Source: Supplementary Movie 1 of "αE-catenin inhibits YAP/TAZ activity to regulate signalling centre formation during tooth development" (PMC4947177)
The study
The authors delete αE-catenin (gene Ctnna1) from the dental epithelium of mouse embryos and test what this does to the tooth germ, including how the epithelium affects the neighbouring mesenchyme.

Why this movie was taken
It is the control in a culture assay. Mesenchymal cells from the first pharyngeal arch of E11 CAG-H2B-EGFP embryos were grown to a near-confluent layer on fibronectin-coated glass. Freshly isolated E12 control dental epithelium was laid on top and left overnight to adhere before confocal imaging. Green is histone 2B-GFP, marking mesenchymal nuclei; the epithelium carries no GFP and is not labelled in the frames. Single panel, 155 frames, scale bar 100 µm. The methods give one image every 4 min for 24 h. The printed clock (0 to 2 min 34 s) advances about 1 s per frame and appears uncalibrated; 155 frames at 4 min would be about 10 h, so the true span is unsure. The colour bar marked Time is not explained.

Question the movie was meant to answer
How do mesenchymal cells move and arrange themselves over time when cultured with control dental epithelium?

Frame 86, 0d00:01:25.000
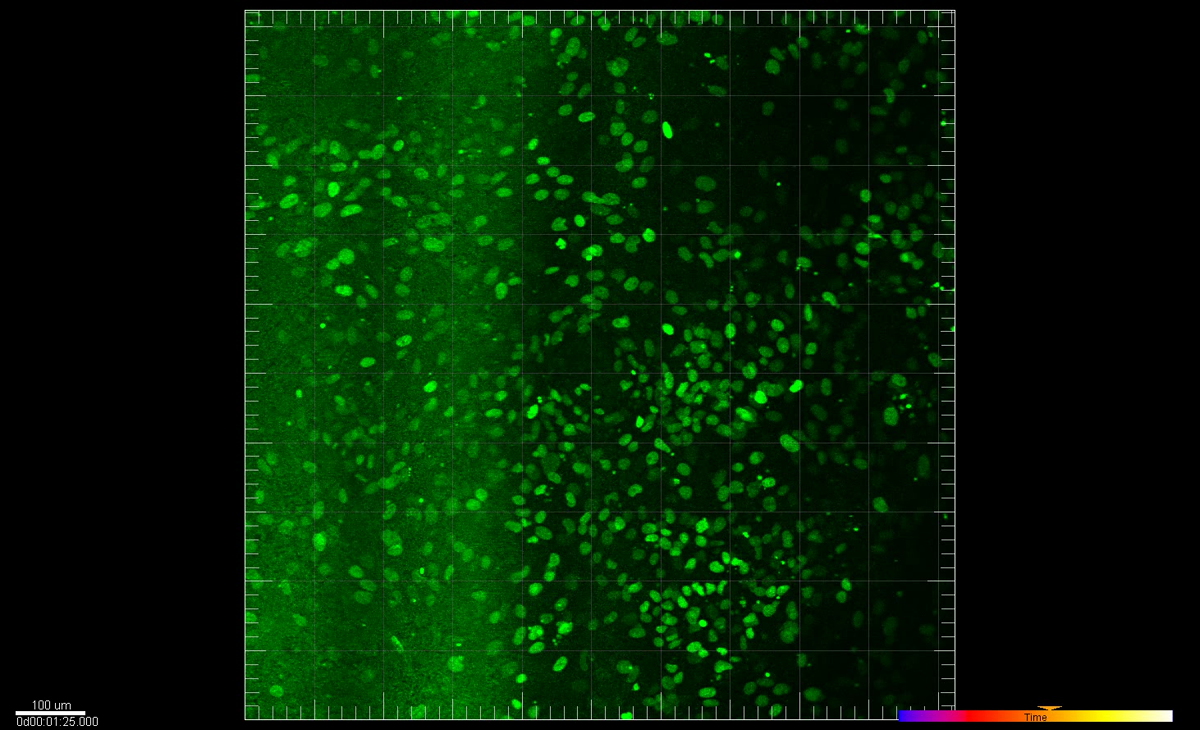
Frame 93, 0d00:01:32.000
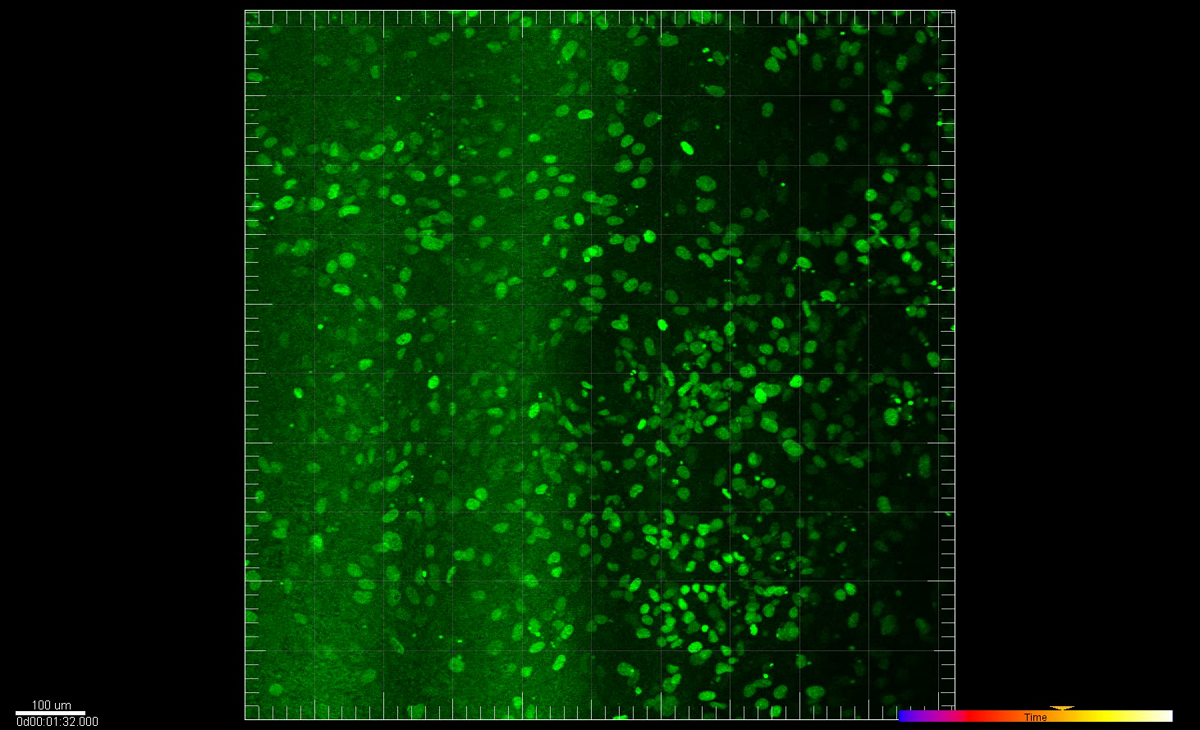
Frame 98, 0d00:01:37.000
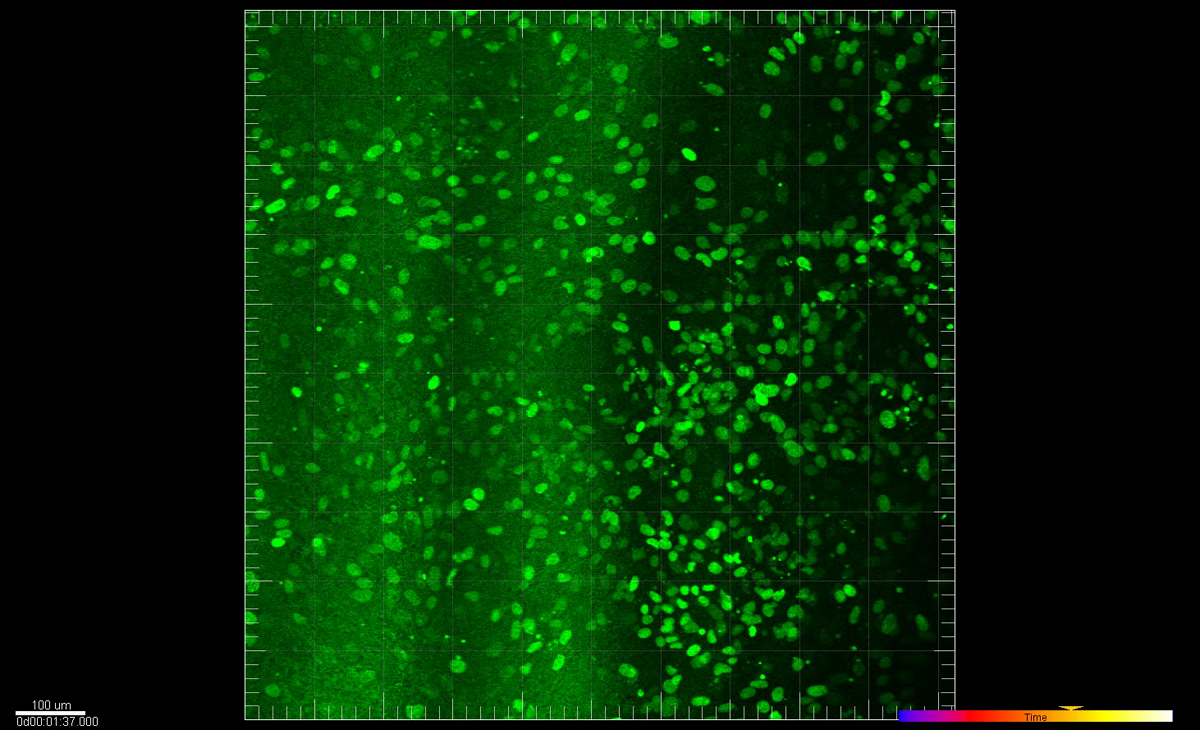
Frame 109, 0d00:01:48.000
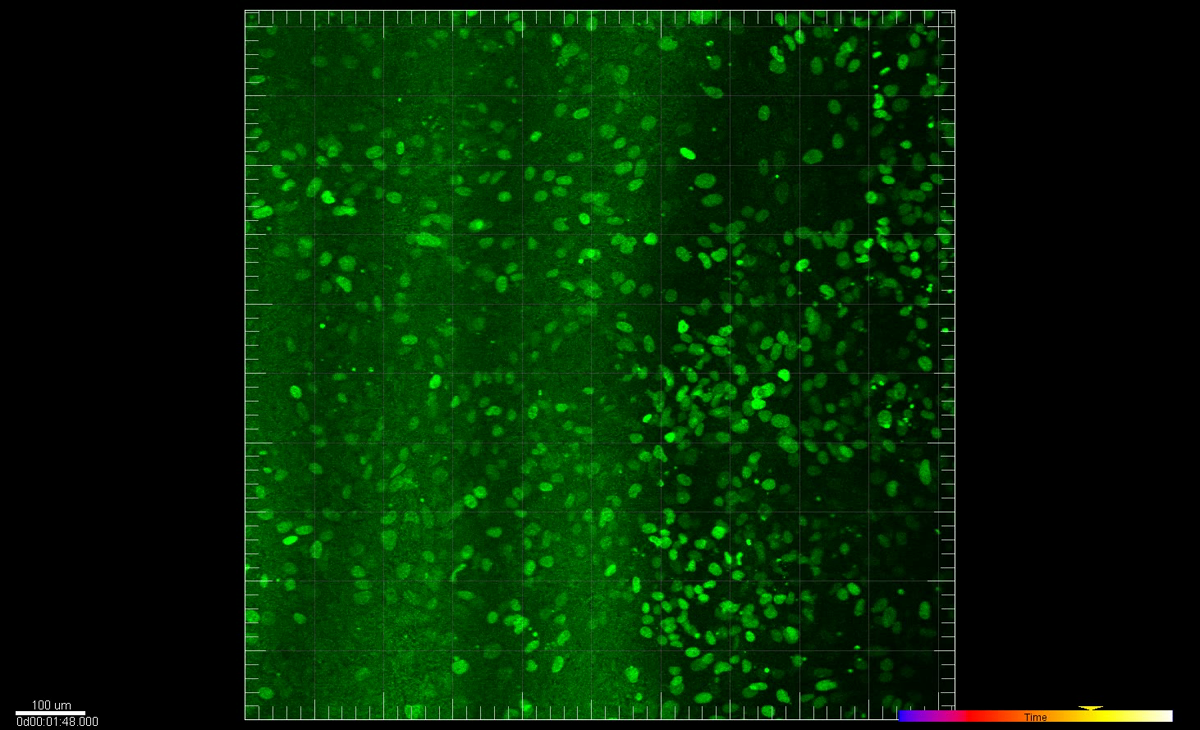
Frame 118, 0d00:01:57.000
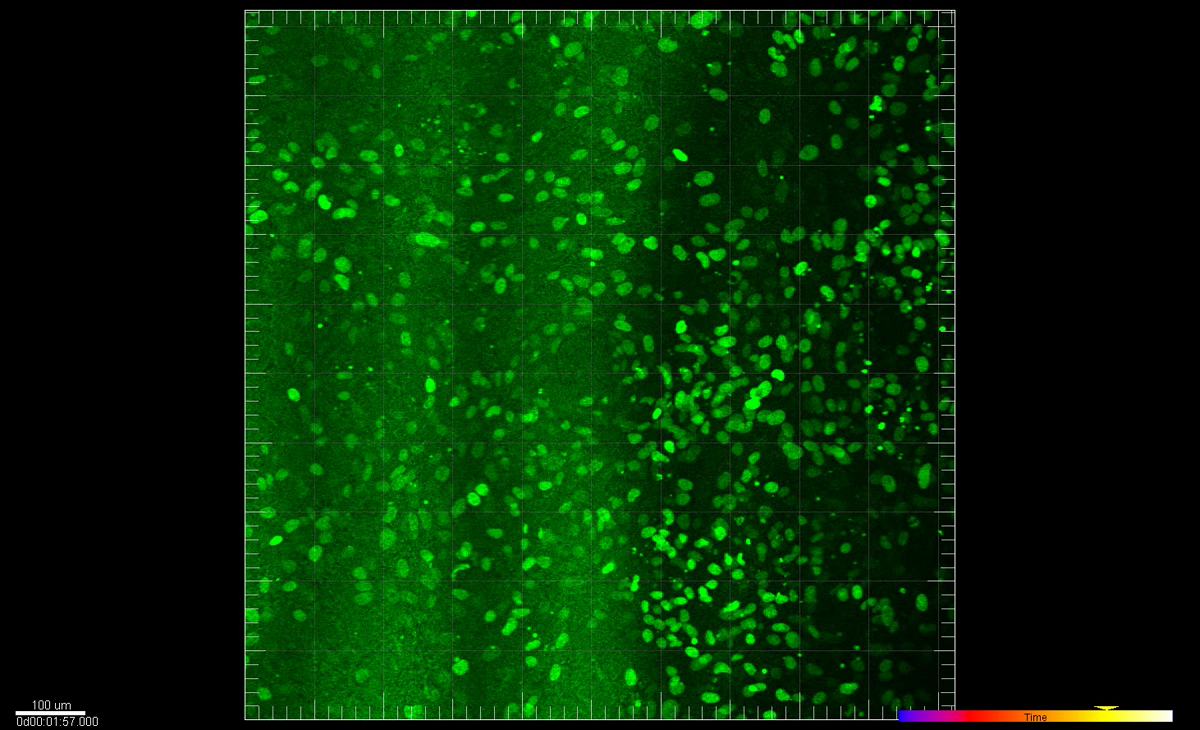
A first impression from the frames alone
Nuclei fill an arc whose long axes follow the strip's edge. Seen: a loose arc at frame 86 becomes a dense curved band by the end, with many nuclei elongated along it and the strip beside it nearly empty. Inference: nuclei lined along a smooth boundary suggest contact guidance by an unlabelled epithelial edge, a contractile cable, or an adhesive mesenchymal band. A scalar density measure would miss this orientation order. Field-wide brightening near frames 93-98 may inflate the early gain but does not by itself explain the orientation.

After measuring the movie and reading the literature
One rim of crowded nuclei aligns late
At one rim of one crowded patch, nuclei become denser and, late in the movie, mostly lie parallel to the rim, but most other rims do not do this, one matching site was found in the mutant culture too, and nothing in the movie shows what causes it.

What cannot be tested comes first. Neither epithelium nor actin is labelled in these frames and there is no second control movie, so the reader's causes (guidance by an epithelial edge, a cable, an adhesive band) remain open.

What is seen is one rim of one crowded group. Its nuclei rise from 9.6 to 16.0 per box while the field total stays flat. The counts survive artificial dimming. The rise is early: the band held 10-12 nuclei before frame 81 and 14.4 by frame 100, across a brightening that also strikes the mutant movie at the same frames. That brightening is probably instrumental and makes the filling look greater; a small depth shift is not excluded. The neighbouring strip was sparse from the start and did not empty.

Orientation follows later. Measured against a strip edge drawn by hand, the mean angle falls from 42 degrees to 22, and 9 of 11 elongated nuclei at frame 155 lie within 30 degrees of it. Because the edge was drawn on the final row, I moved and turned it across both movies. A late angle this low turned up at 43 of 228 other control sites and 40 of 240 mutant sites. Adding the fall and a gain in nuclei left 1 of 228 and 1 of 240. The combination is therefore unusual, which speaks against pure chance, but it was chosen by eye from hundreds of places, and it also occurs once with mutant epithelium.

It is not a general rule of edges. Across the field, axis-to-edge order is slight and changes with smoothing (best p=0.027 of six tests), though planting 10% aligned nuclei would be visible. Nuclei in the band were also mutually aligned at frames 41-48, before the window.

The row has mixed origins: one nucleus linked from the strip side, one daughter of a division at frames 136-142, and others already in the band at other angles. Packing of neighbours in a crowded rim is the simplest reading, at about 45%; chance about 30%.

The source reports condensation in this assay but not this band. It does use aligned long axes to draw the condensation border in sections, similar in control and mutant. Fibroblasts aligning along culture boundaries and nuclei elongating in arch condensations are known. What is left as new is a late turn at one rim, worth a replicate with labelled epithelium but not a finding by itself.

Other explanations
1) Chance fluctuation at a spot picked by eye (about 30%). For: late angle alone matched at 43 of 228 control and 40 of 240 mutant sites; late S in 23 of 507 and 34 of 526 boxes; edge drawn after the fact. Against: the combined gain and fall is rare; 0 of 507 and 0 of 526 boxes match both gain and S, and for a 43 px square box 1 and 1; the fall continues over frames 131-155.
2) Guidance by an unlabelled epithelial edge (about 12%). For: the same data; Fig. 5i by eye shows a few stretched nuclei curving round the circled epithelium (unquantified). Against: epithelium not located here; matching site with mutant epithelium.
3) Contractile supracellular cable (about 5%). Not testable, no actin label.
4) Brightness, depth or merging artefact (about 8%). For: much of the gain falls on the shared brightening; a slight depth shift is not excluded. Against: dimming test, and restricting to area under 230 px still gives 8.75 to 14.4 nuclei and S 0.60; focus index 0.144 to 0.142. Drift (3.4 px at most) is too small.
An adhesive mesenchymal band is a form of the main reading; band nuclei drift about 12 px left while strip nuclei hardly move.

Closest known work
PMC4947177 (source, opened) is nearest: coherent long axes mark condensed dental mesenchyme in fixed sections, in both genotypes. Left as new: only the time course at one rim in culture. PMC8478414 (opened): fibroblasts at a pattern boundary align circumferentially (3T3; rat embryonic fibroblasts at 24 h, which turn radial by 48 h). Same kind of order, but on printed patterns and across the whole boundary. PMC10553821 (opened): mesenchymal nuclei and divisions align with tension; daughters of recent divisions join dermal condensates; skin, not tooth. PMC4523177 (opened): nuclei become elongated and cells organised during condensation of chick pharyngeal-arch cartilage, with actin rearrangement; fixed tissue. PMC11459176 (listing only): model in which near-confluent monolayers gain local order from flow.

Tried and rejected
First draft concluded that alignment was no more than chance; the hand-drawn-edge and moved-edge tests went against that and the claim was narrowed. Angle to the computed density contour (50, 40, 43, 48, 44, 34 deg at frames 85-155) was set aside as noisy in this sparse place, but it counts against strong alignment. A raw fixed threshold (area 0.05 to 0.35) is inflated by brightening. A slightly different band box gave a smaller gain, 11.75 to 14.3; other box shapes gave ratios 1.20-1.67, so the size of the gain depends on the box. A tall 28 x 65 half-size box showed gain 1.24 and S 0.56, matched by 7 and 12 other boxes, so the result is specific to a wide band. Drift, dimming and large merged objects rejected as sole causes. Automatic links break often and serve only as examples. Movie 2 arrows were not used as data.

